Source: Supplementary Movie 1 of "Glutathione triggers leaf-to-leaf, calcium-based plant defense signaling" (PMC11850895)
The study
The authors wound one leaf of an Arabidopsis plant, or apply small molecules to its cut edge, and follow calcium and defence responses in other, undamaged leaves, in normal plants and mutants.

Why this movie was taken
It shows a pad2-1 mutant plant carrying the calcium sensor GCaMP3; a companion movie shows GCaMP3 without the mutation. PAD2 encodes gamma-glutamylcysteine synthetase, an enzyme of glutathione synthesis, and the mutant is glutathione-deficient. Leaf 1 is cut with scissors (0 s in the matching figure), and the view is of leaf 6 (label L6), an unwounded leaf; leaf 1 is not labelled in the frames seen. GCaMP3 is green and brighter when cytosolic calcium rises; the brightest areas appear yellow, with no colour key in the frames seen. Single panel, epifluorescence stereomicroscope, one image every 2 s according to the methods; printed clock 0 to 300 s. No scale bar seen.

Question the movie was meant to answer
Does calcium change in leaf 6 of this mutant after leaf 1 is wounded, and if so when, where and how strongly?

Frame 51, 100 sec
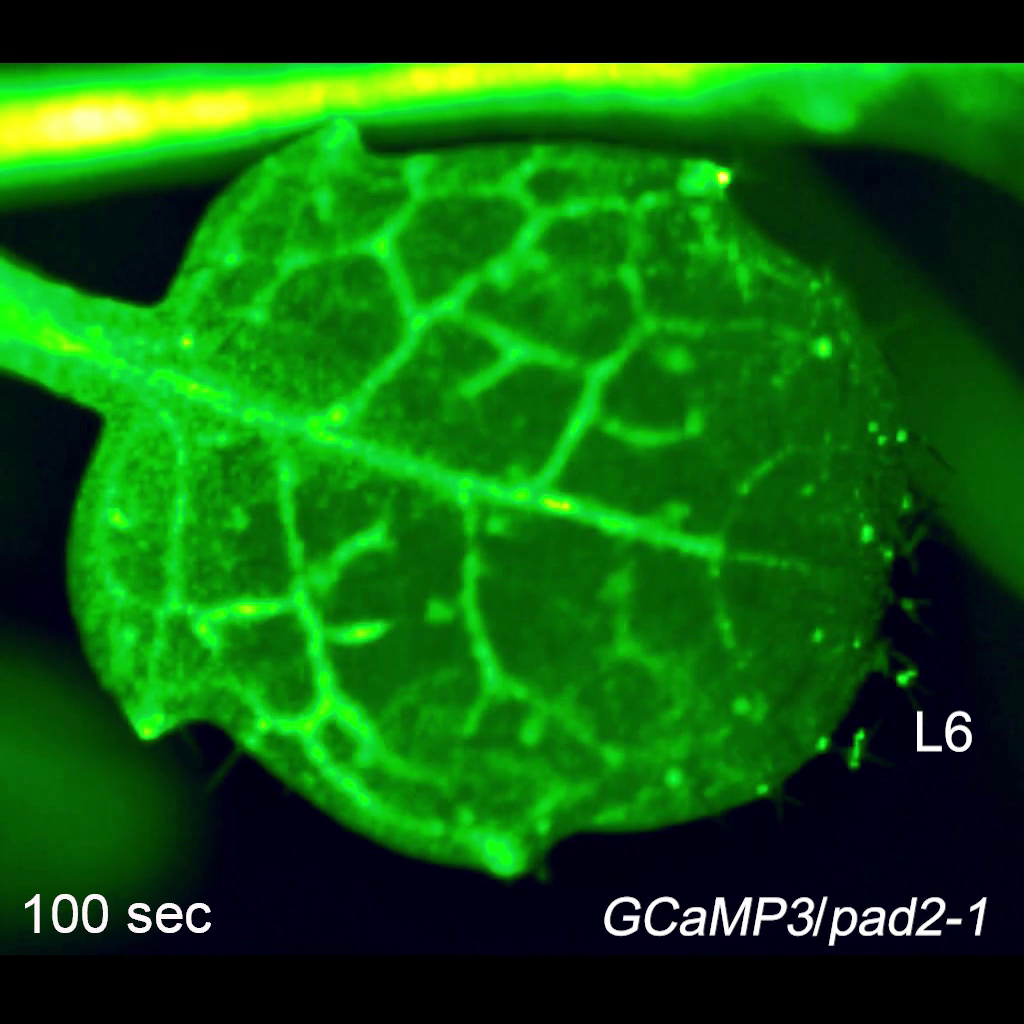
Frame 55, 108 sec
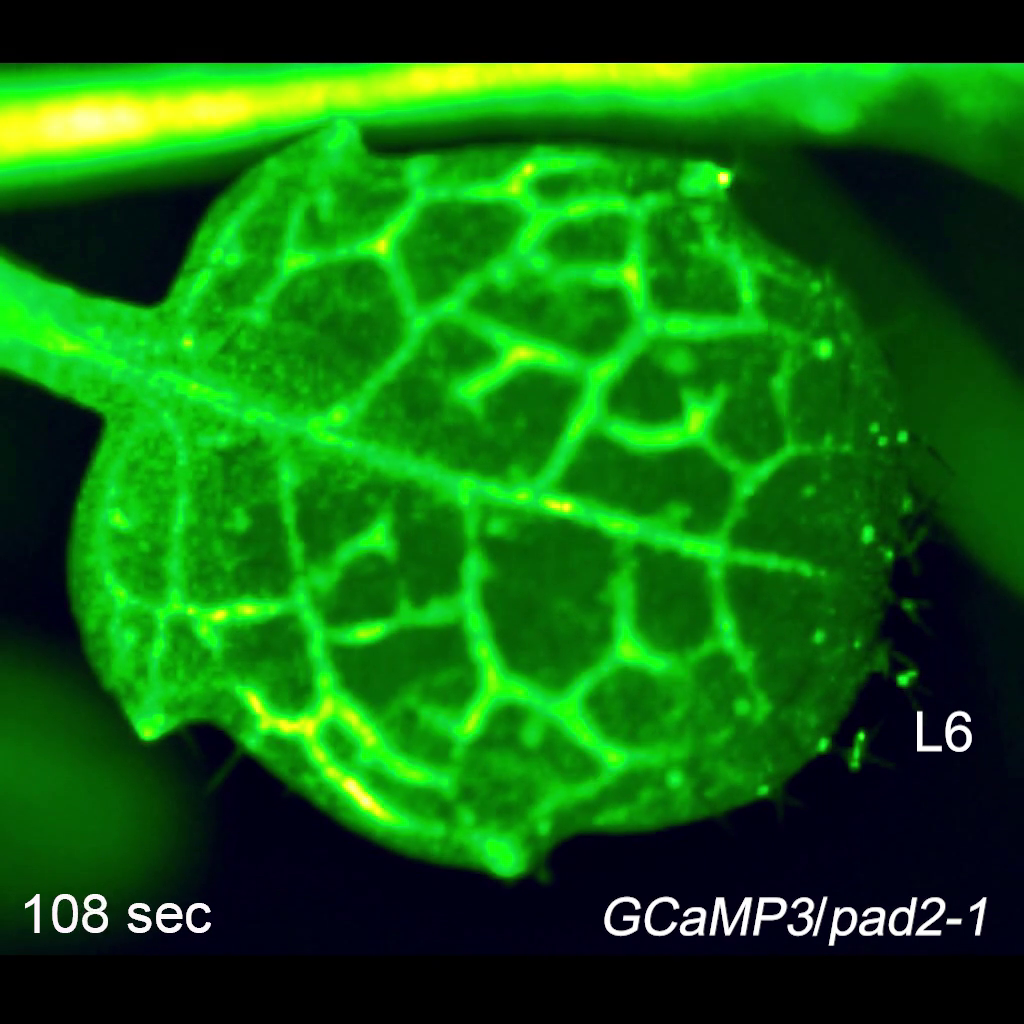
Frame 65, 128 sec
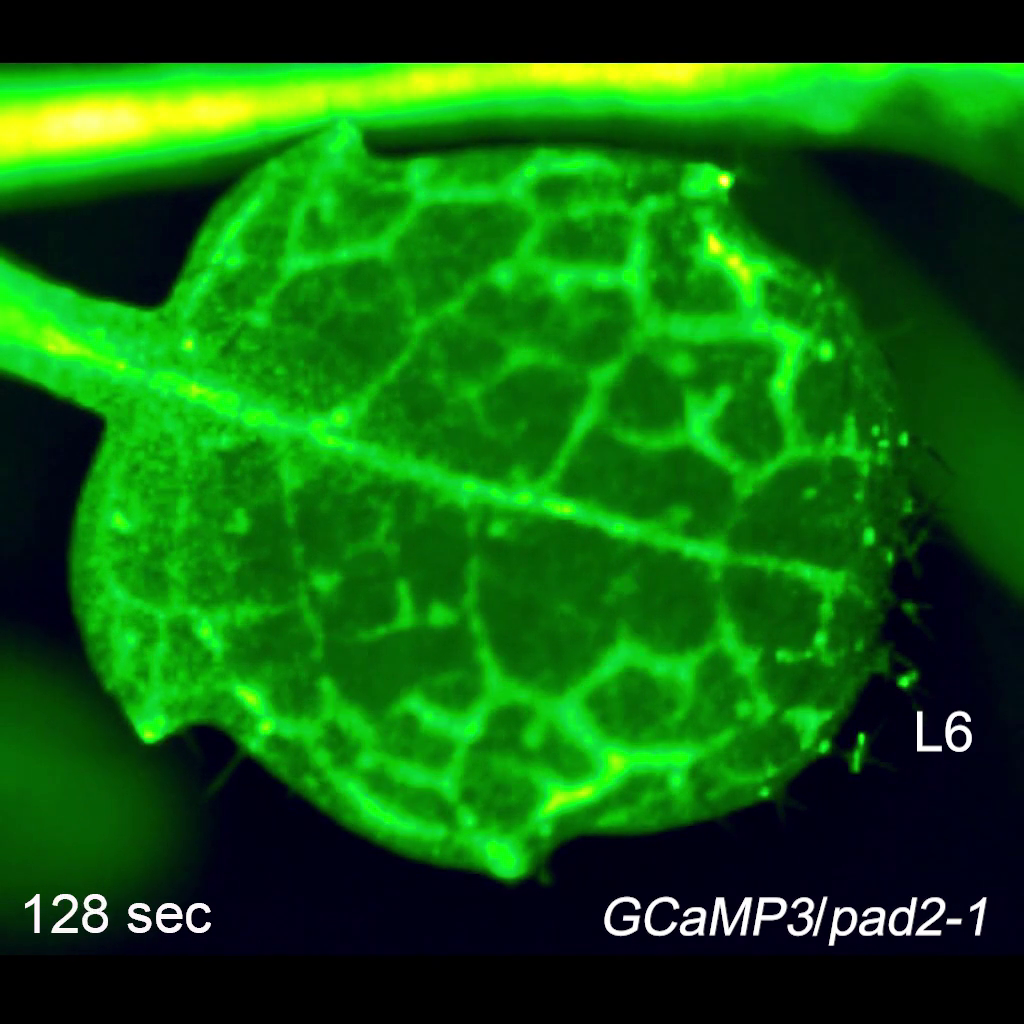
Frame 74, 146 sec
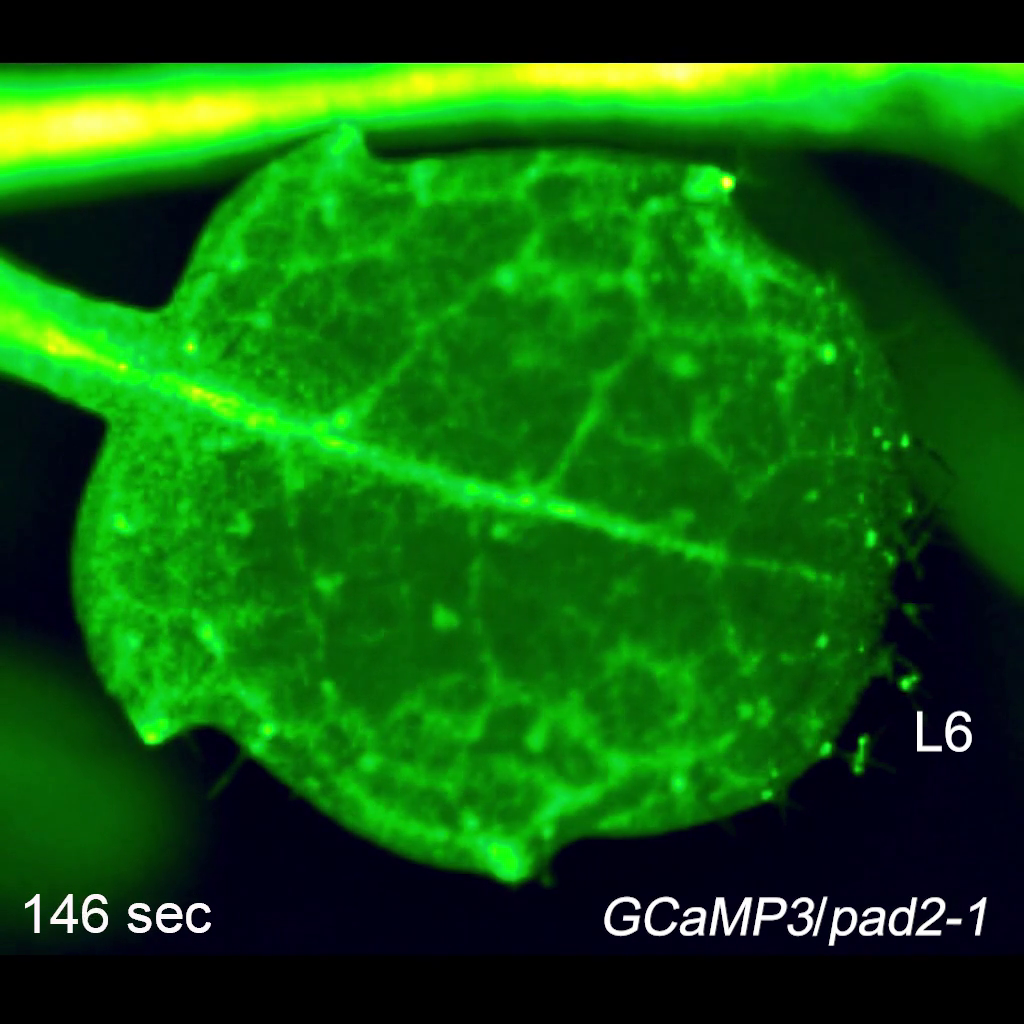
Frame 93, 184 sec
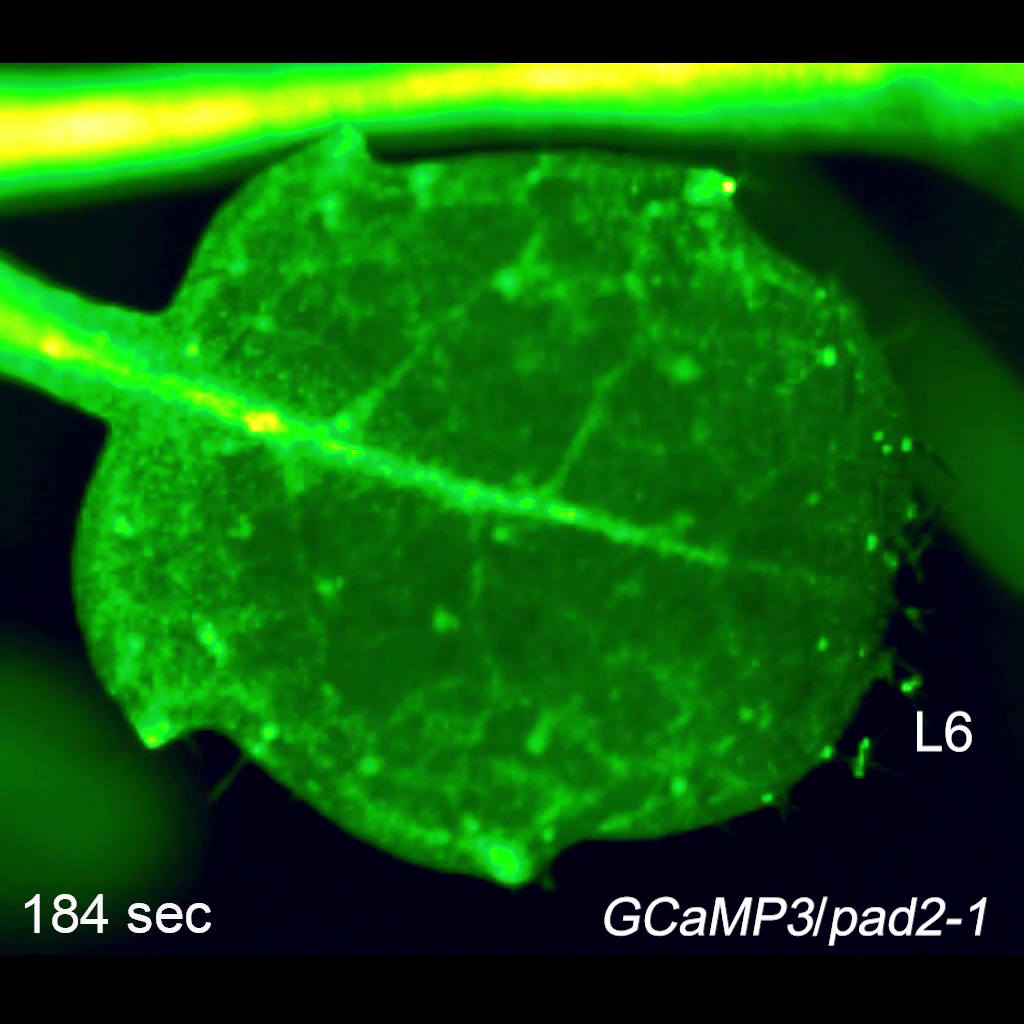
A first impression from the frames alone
In pad2-1 the wound signal fills the vein network but does not invade the mesophyll. Frames: GCaMP3 lights nearly the whole reticulum by about 108-120 s, yet the areoles stay dark then and remain dark at 300 s. The earlier notes record that in two wild-type leaves from the same study calcium moves from veins into areoles in this period. Inference: low glutathione may leave vascular transmission largely working but weaken a separate vein-to-mesophyll step, through less elicitor unloading, lower receptor responsiveness or altered plasmodesmata. One mutant plant and uncalibrated displays limit the claim.

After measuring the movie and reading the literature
Low-glutathione leaf lacks the wound signal's second phase
In one glutathione-poor Arabidopsis plant, calcium from a distant wound briefly and weakly lit the leaf's veins, and none of 48 patches between veins showed the strong lasting rise seen in 85 of 89 patches in two normal leaves; why is untested.

Two tests the claim needs cannot be run: there is one pad2-1 movie, and its vein signal is too weak to match areoles with wild type. What follows is therefore one mutant leaf against two wild-type leaves.

After leaf 1 is cut, calcium in wild-type leaf 6 rises twice. A wave runs through the veins; after a dip, a slower rise fills the tissue between them. In the glutathione-deficient pad2-1 leaf the first wave occurs, but small, and the second hardly occurs in the blade. Late in the movie 0 of 48 mutant areoles exceed dF/F 0.5, against 44 of 47 and 41 of 42 in wild type. Away from the midrib, mutant veins peak at 1.00 at 114 s and return to 0.13 by 300 s; mean areole signal stays near 0.15 or below. Displayed areole baseline equals Movie 8, though exposure and sensor level are uncalibrated.

Three parts of the first reading need changing. Areoles dark at 108-120 s are seen in wild-type Movie 2 too. The vascular wave is not intact: its peak is about a quarter of wild type. And spread is not abolished: 5 of 48 areoles reach 0.29-0.49, and tissue beside the midrib brightens and widens after 220 s.

The cause is inferred. Weaker drive is simplest: within wild-type leaves, late areole signal follows mean vein signal (Spearman 0.71 in both), and 100 mM glutamate or glutathione on pad2-1 leaf 1 produces a large sustained rise in leaf 6. Against it, tiles with similar vein peaks filled in wild type but not in pad2-1, and vein peak itself predicts filling poorly in pad2-1 and Movie 8. Sustained vein signal, however, does not overlap between genotypes, so a separate vein-to-mesophyll defect is neither shown nor excluded.

The paper reports reduced amplitude and kinetics from a whole-leaf region. Fig. 1f shows the pattern and Fig. 1g plots a biphasic wild-type mean (n=14) and a single-humped pad2-1 mean (n=16), so the missing second rise is probably not peculiar to this plant; its place between veins is measured only here. Separate vascular and distal waves are known (PMC9586480), and reduced spread from veins is published for cngc2 and cngc4 (PMC12411437). This is a new genotype for a known kind of phenotype. Decisive test: graded wounds or GSH doses matching vein amplitude and duration between genotypes, one exposure, ten minutes.

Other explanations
(a) Separate vein-to-mesophyll defect (reader's idea: unloading, responsiveness, plasmodesmata), about 20%. FOR: tile comparison at equal vein peak. AGAINST: that match vanishes for whole areoles and for sustained vein signal; midrib spread; response to saturating Glu/GSH, which could mask a modest defect. Plasmodesmata untested. (b) Slower response cut off at 300 s, about 10%. FOR: midrib still rising at 300 s; Fig. 1g kinetics slower. AGAINST: minor veins near baseline by 300 s; mean trace falls to 250 s. (c) Leaf-to-leaf variability, about 5%. FOR: one mutant leaf; parts of distal Movie 2 and some Movie 3 leaves stay poorly filled. AGAINST: n=16 versus 14 means. (d) Low sensor, focus or display, about 5%. FOR: exposures and offsets unknown; no sensor-level control. AGAINST: areole baseline equal to Movie 8 and veins respond in the same frames.

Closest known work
Nearest: PMC12411437 (opened): in cngc2 and cngc4 the wound Ca2+ wave reaches systemic veins as in wild type but spreads less into the lamina. Same: vein-confined systemic signal. Different: gene, and pad2-1 veins are also weak. PMC9586480 (opened): primary vascular wave and slower distal wave leaving the veins, with amino-acid release and GLR3.3 proposed; no glutathione mutant in passages read. PMC11850895 (opened): whole-leaf reduction in pad2-1. Left as new: only that, in one pad2-1 leaf, the missing part is the second, between-vein phase. No paper on this in glutathione-deficient plants appeared in 6 searches.

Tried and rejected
Registration on raw log images locked to fixed text, replaced and checked; one script failed. Rejected: areoles dark at 108-120 s as a mutant trait; vascular step largely intact; no invasion at all; absent sensor. Weakened: the tile match at equal vein peak, because whole-areole and sustained-signal matching leaves almost no overlap. Not supported: a simple vein-peak threshold.

